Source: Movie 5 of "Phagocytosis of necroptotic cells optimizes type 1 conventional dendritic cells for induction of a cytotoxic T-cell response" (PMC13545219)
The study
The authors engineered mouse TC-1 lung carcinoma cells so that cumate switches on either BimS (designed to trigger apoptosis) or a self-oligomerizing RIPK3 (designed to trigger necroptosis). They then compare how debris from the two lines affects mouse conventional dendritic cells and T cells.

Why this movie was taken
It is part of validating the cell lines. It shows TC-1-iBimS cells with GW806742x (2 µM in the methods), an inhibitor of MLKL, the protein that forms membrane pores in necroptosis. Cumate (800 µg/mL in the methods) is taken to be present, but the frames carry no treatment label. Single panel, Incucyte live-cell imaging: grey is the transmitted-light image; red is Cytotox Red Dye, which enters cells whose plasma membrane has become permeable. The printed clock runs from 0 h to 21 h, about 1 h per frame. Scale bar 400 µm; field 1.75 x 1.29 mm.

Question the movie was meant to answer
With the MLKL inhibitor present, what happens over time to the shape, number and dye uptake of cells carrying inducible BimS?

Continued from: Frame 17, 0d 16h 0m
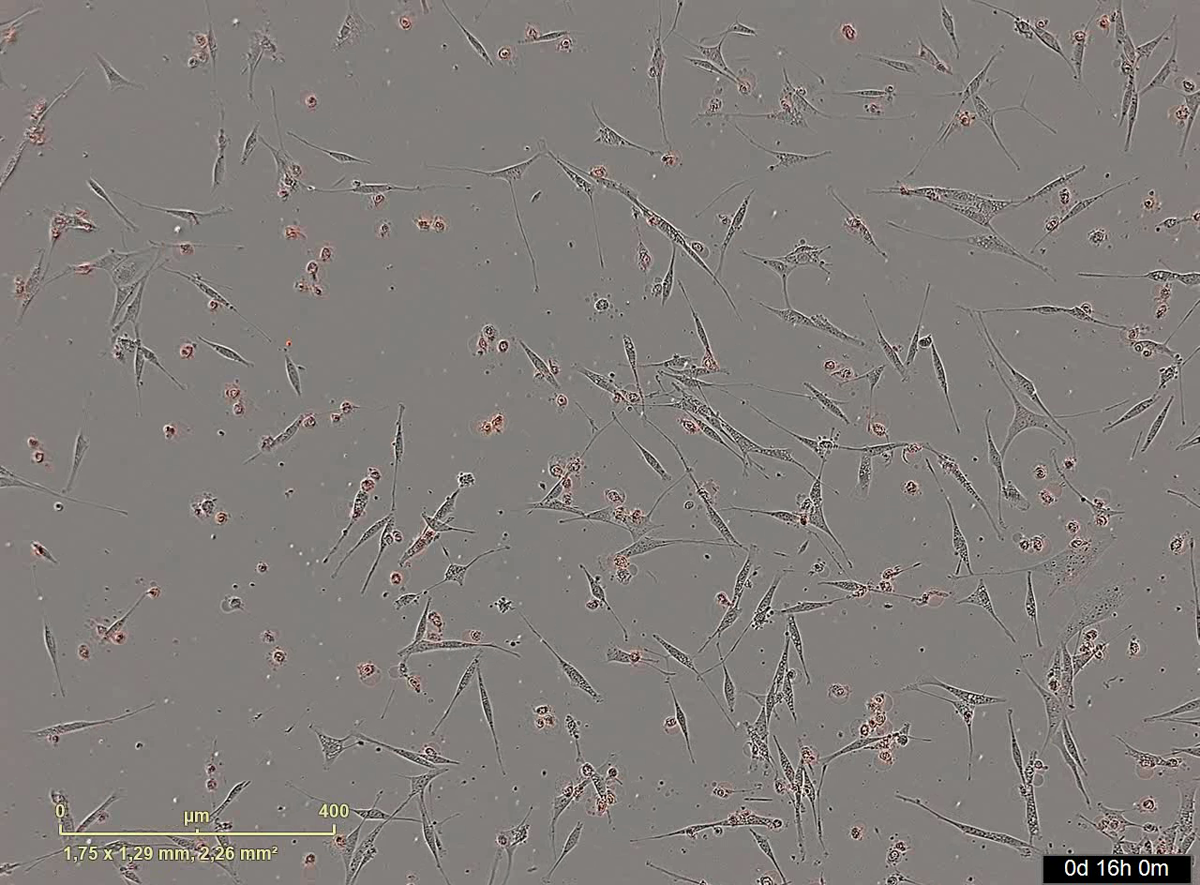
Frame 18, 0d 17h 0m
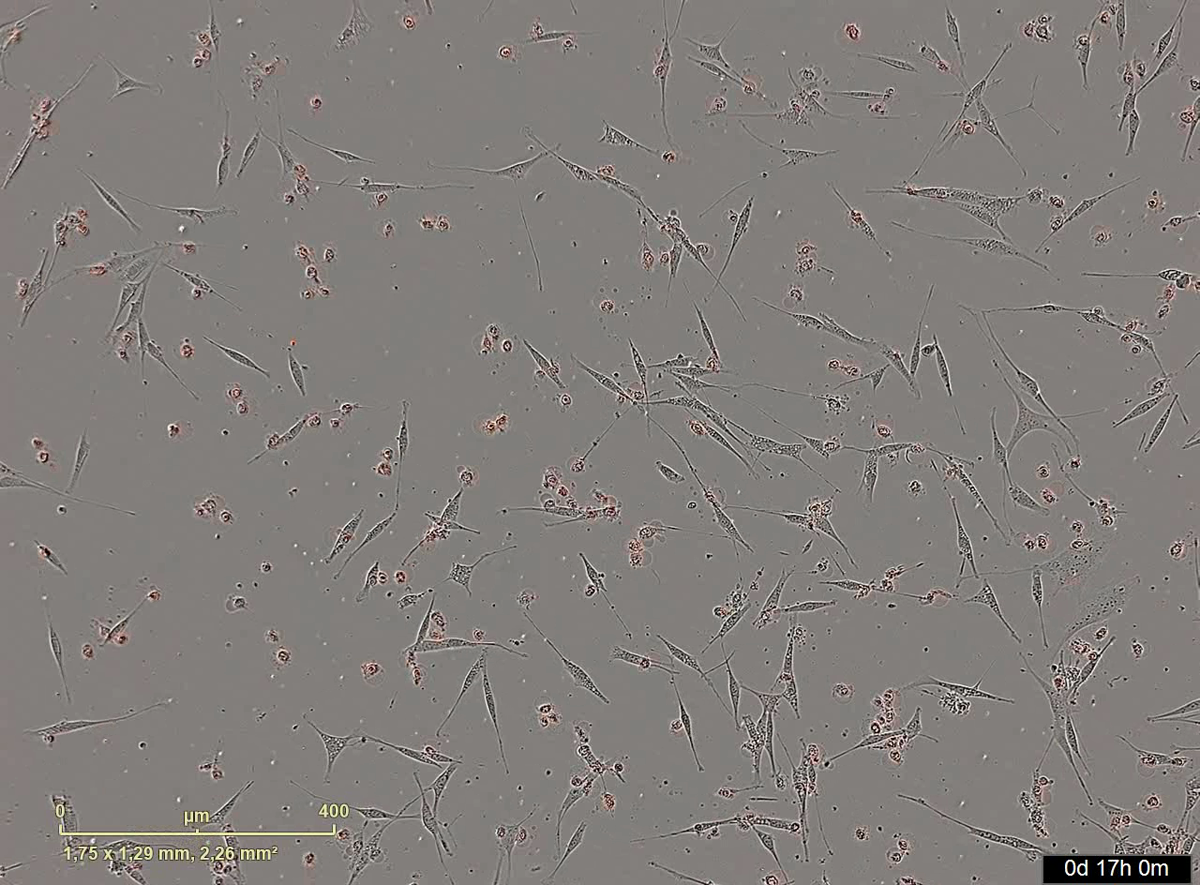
BimS-driven death now takes some cells from spread to permeable within a single hour. A broad cell with a long process, lying against the pair of corpses that stained earlier, excludes dye at 16 h. By 17 h it is one blistered, swollen body that stains only weakly, its thin process still stretched across the substrate, while the brighter bodies beside it are the older pair. A branched group, spread and dye-free at 16 h apart from small surface blebs, becomes several stained fragments in the same hour. Contraction probably outpaced release of the process's adhesions, and any dye-free stage was shorter than the sampling interval.

Others still pause before leaking. An isolated bleb cluster, dye-free at 16 h, swells and stains faintly by 17 h, while two more spindle cells collapse into largely dye-free blebs, one beside a neighbour that stays elongated. Sharing contacts and medium evidently does not synchronise commitment.

One spindle cell loses its processes and shortens to a dye-free oval, which could be early collapse or rounding for mitosis. Many elongated cells survive, but the attached population keeps shrinking despite MLKL inhibition. Which enzyme or pore drives the fast lysis cannot be told here.

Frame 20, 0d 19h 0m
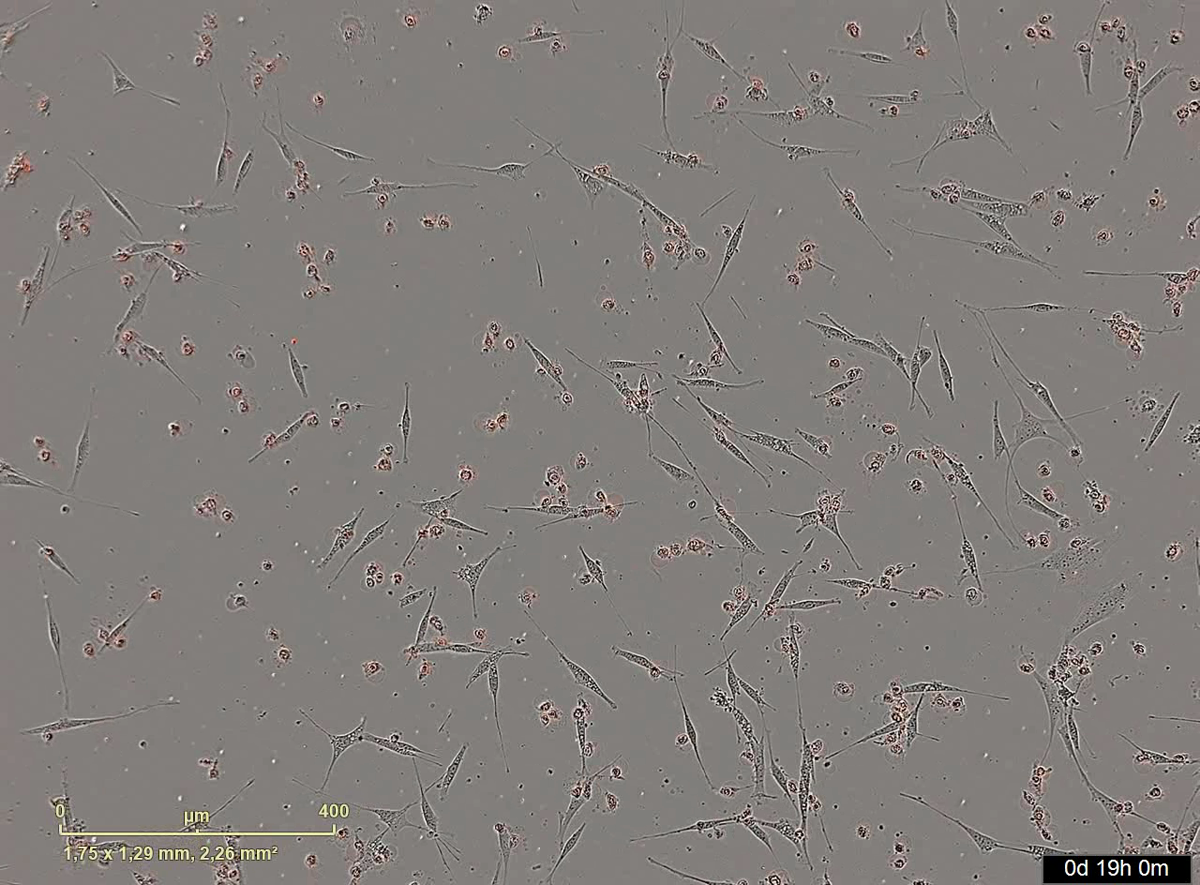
BimS-driven death continues at much the same pace, and several cells now pass through the whole sequence in two hours. An angular spread cell becomes a dye-free bleb cluster by 18 h and a swollen body with a thin envelope by 19 h. A nearby spindle cell also blebs by 18 h, and probably accounts for the stained body close by at 19 h. The blebs beside a persistently elongated neighbour stain by 18 h, yet that neighbour survives.

One isolated spindle cell is slower: it rounds up smoothly by 18 h, then blebs while still largely excluding dye. Conversely, a short oval cell re-extends a tapered process by 19 h, so shortening alone does not mark commitment.

Many elongated cells still exclude dye; low BimS expression or strong BCL-2-family buffering could explain their delay. Fresh dye-free blebs show that execution is still starting in new cells. With MLKL inhibited, the order still fits apoptosis followed by secondary necrosis, without showing which molecule opens the membrane.

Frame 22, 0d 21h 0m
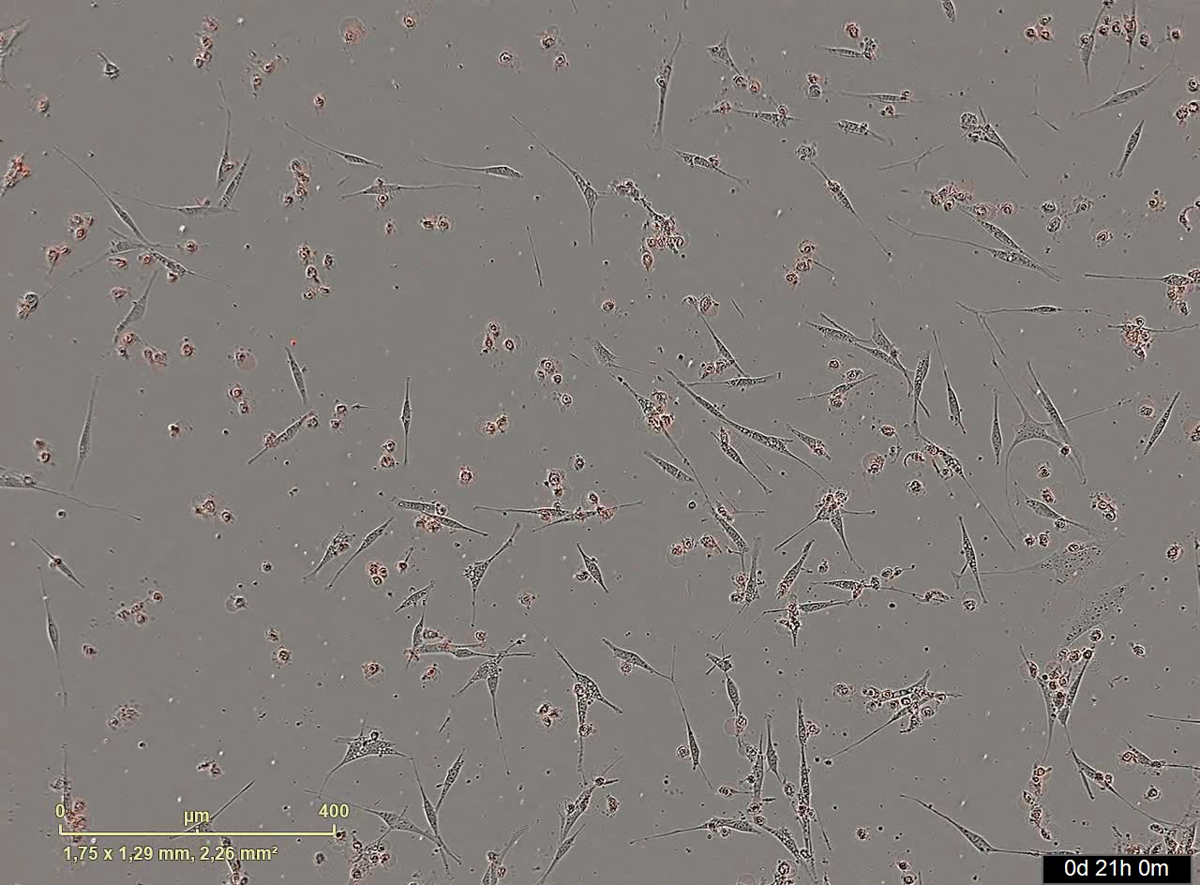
BimS-driven death is still advancing when the movie ends, and the order has not changed. One long spindle cell is stretched at 19 h. By 20 h it has drawn back into largely dye-free blebs where its process touched a neighbour, and by 21 h those blebs are swollen and stained, while the neighbour stays elongated. Two isolated spindle cells collapse by 20 h and stain by 21 h.

Other cells start later: an angular cell still spread at 20 h is a compact, dye-free cluster at 21 h, and a very long cell breaks into a chain of blebs within that last hour.

Many elongated cells still exclude dye, so killing is asynchronous and incomplete at 21 h, probably reflecting uneven BimS levels or apoptotic thresholds. MLKL inhibition does not prevent the shrinkage, blebbing, attached-cell loss or later leakage, consistent with apoptosis and MLKL-independent secondary necrosis. In the study's companion movies the same inhibitor keeps most iRIPK3 cells spread, so MLKL was probably blocked here. Yet iBimS cells filmed without it lose nearly all their spread cells by about 12 h, so death in this well is slower and less complete. Whether that is the drug, an off-target effect or a difference between wells, one field each cannot say.

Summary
Cumate is expected to induce BimS, which from other work frees BAX and BAK to permeabilise mitochondria and activate caspases. Consistent with a delay for BimS to build up, the carcinoma cells at first spread, lengthened and apparently divided (0–3 h), with only a handful of dye-positive bodies.

The first cell to show the whole sequence was spread at 2 h, blebbed at 3 h and stained at 4 h, and more attached cells collapsed by 6 h. Blebs alone were not proof of death: two cells that were lobed at 3 h rounded up and had flattened again by 6 h. By 9 h a few dozen bodies were stained, and a repeated order was evident: an attached cell contracted, broke into dye-free blebs, then took up Cytotox Red, often within about an hour and often as a swollen envelope around a compact core. This fits apoptosis followed by secondary necrosis.

Death stayed asynchronous. Up to 12 h, losses barely dented the attached population; from 14 h it visibly thinned, and by 21 h stained corpses and small debris lay across the field. Some cells went from spread to permeable within one hourly interval. Many elongated, dye-free cells remained, and new collapses were still starting.

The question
With the MLKL inhibitor present, cells shrink, bleb and detach or fragment. Attached cells, maintained to about 9–12 h, become much sparser by 21 h. Dye-positive bodies rise from about 10 (0–4 h) to about 50 (9 h), 85 (12 h) and 125–140 (17–21 h), usually after blebbing. The inhibitor therefore does not prevent death or membrane leakage.

The movie answers clearly what happens to shape, number and dye uptake; 0, 9, 12, 17 and 21 h show the course, and the 8–9 h and 11–12 h steps show blebs becoming dye-positive. It has no control of its own, but the study's companion movies help. With the caspase inhibitor Q-VD-OPh, iBimS cells stay spread and dye-positive bodies stay below ten, so this death needs caspases. The same MLKL inhibitor largely protects iRIPK3 cells, so it probably works. Without any inhibitor, however, iBimS cells die sooner and more completely: about 80 stained bodies by 6 h, 200 by 9 h, and almost no spread cells after 12 h. "Does not block" is supported; "has no effect" is not. The slower death could be a partial or off-target drug effect or a difference in induction between wells, and one field per condition cannot separate these.

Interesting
1. Two very broad, flat cells lie side by side from 0 to 21 h while neighbours die. They could be senescent or polyploid cells with high BCL-XL, or may express little BimS. Confidence: high that they persist, low on the cause. Test: a BimS reporter, DNA content and senescence staining, and BCL-XL inhibition.

2. Stained corpses stay in place for hours (one pair from 12 to 21 h), and many bodies sit against surviving cells. Clearance seems poor, so leaky debris may accumulate for dendritic cells to meet; neighbours might still engulf some. Confidence: high for persistence, low for uptake. Test: pH-sensitive corpse labelling with confocal imaging.

3. The interval from blebbing to leakage varies, and paired bodies can leak about an hour apart. Gasdermin E cleavage may differ between cells. NINJ1 is a weaker candidate for dye entry itself, because in fibroblasts its loss limited release of large molecules but not small-dye uptake during secondary necrosis (PMC10657445). Confidence: moderate for the variation, given hourly sampling; low for the mechanism. Test: minute-scale imaging with a caspase reporter in gasdermin E- or NINJ1-deficient cells, measuring both dye entry and protein release.

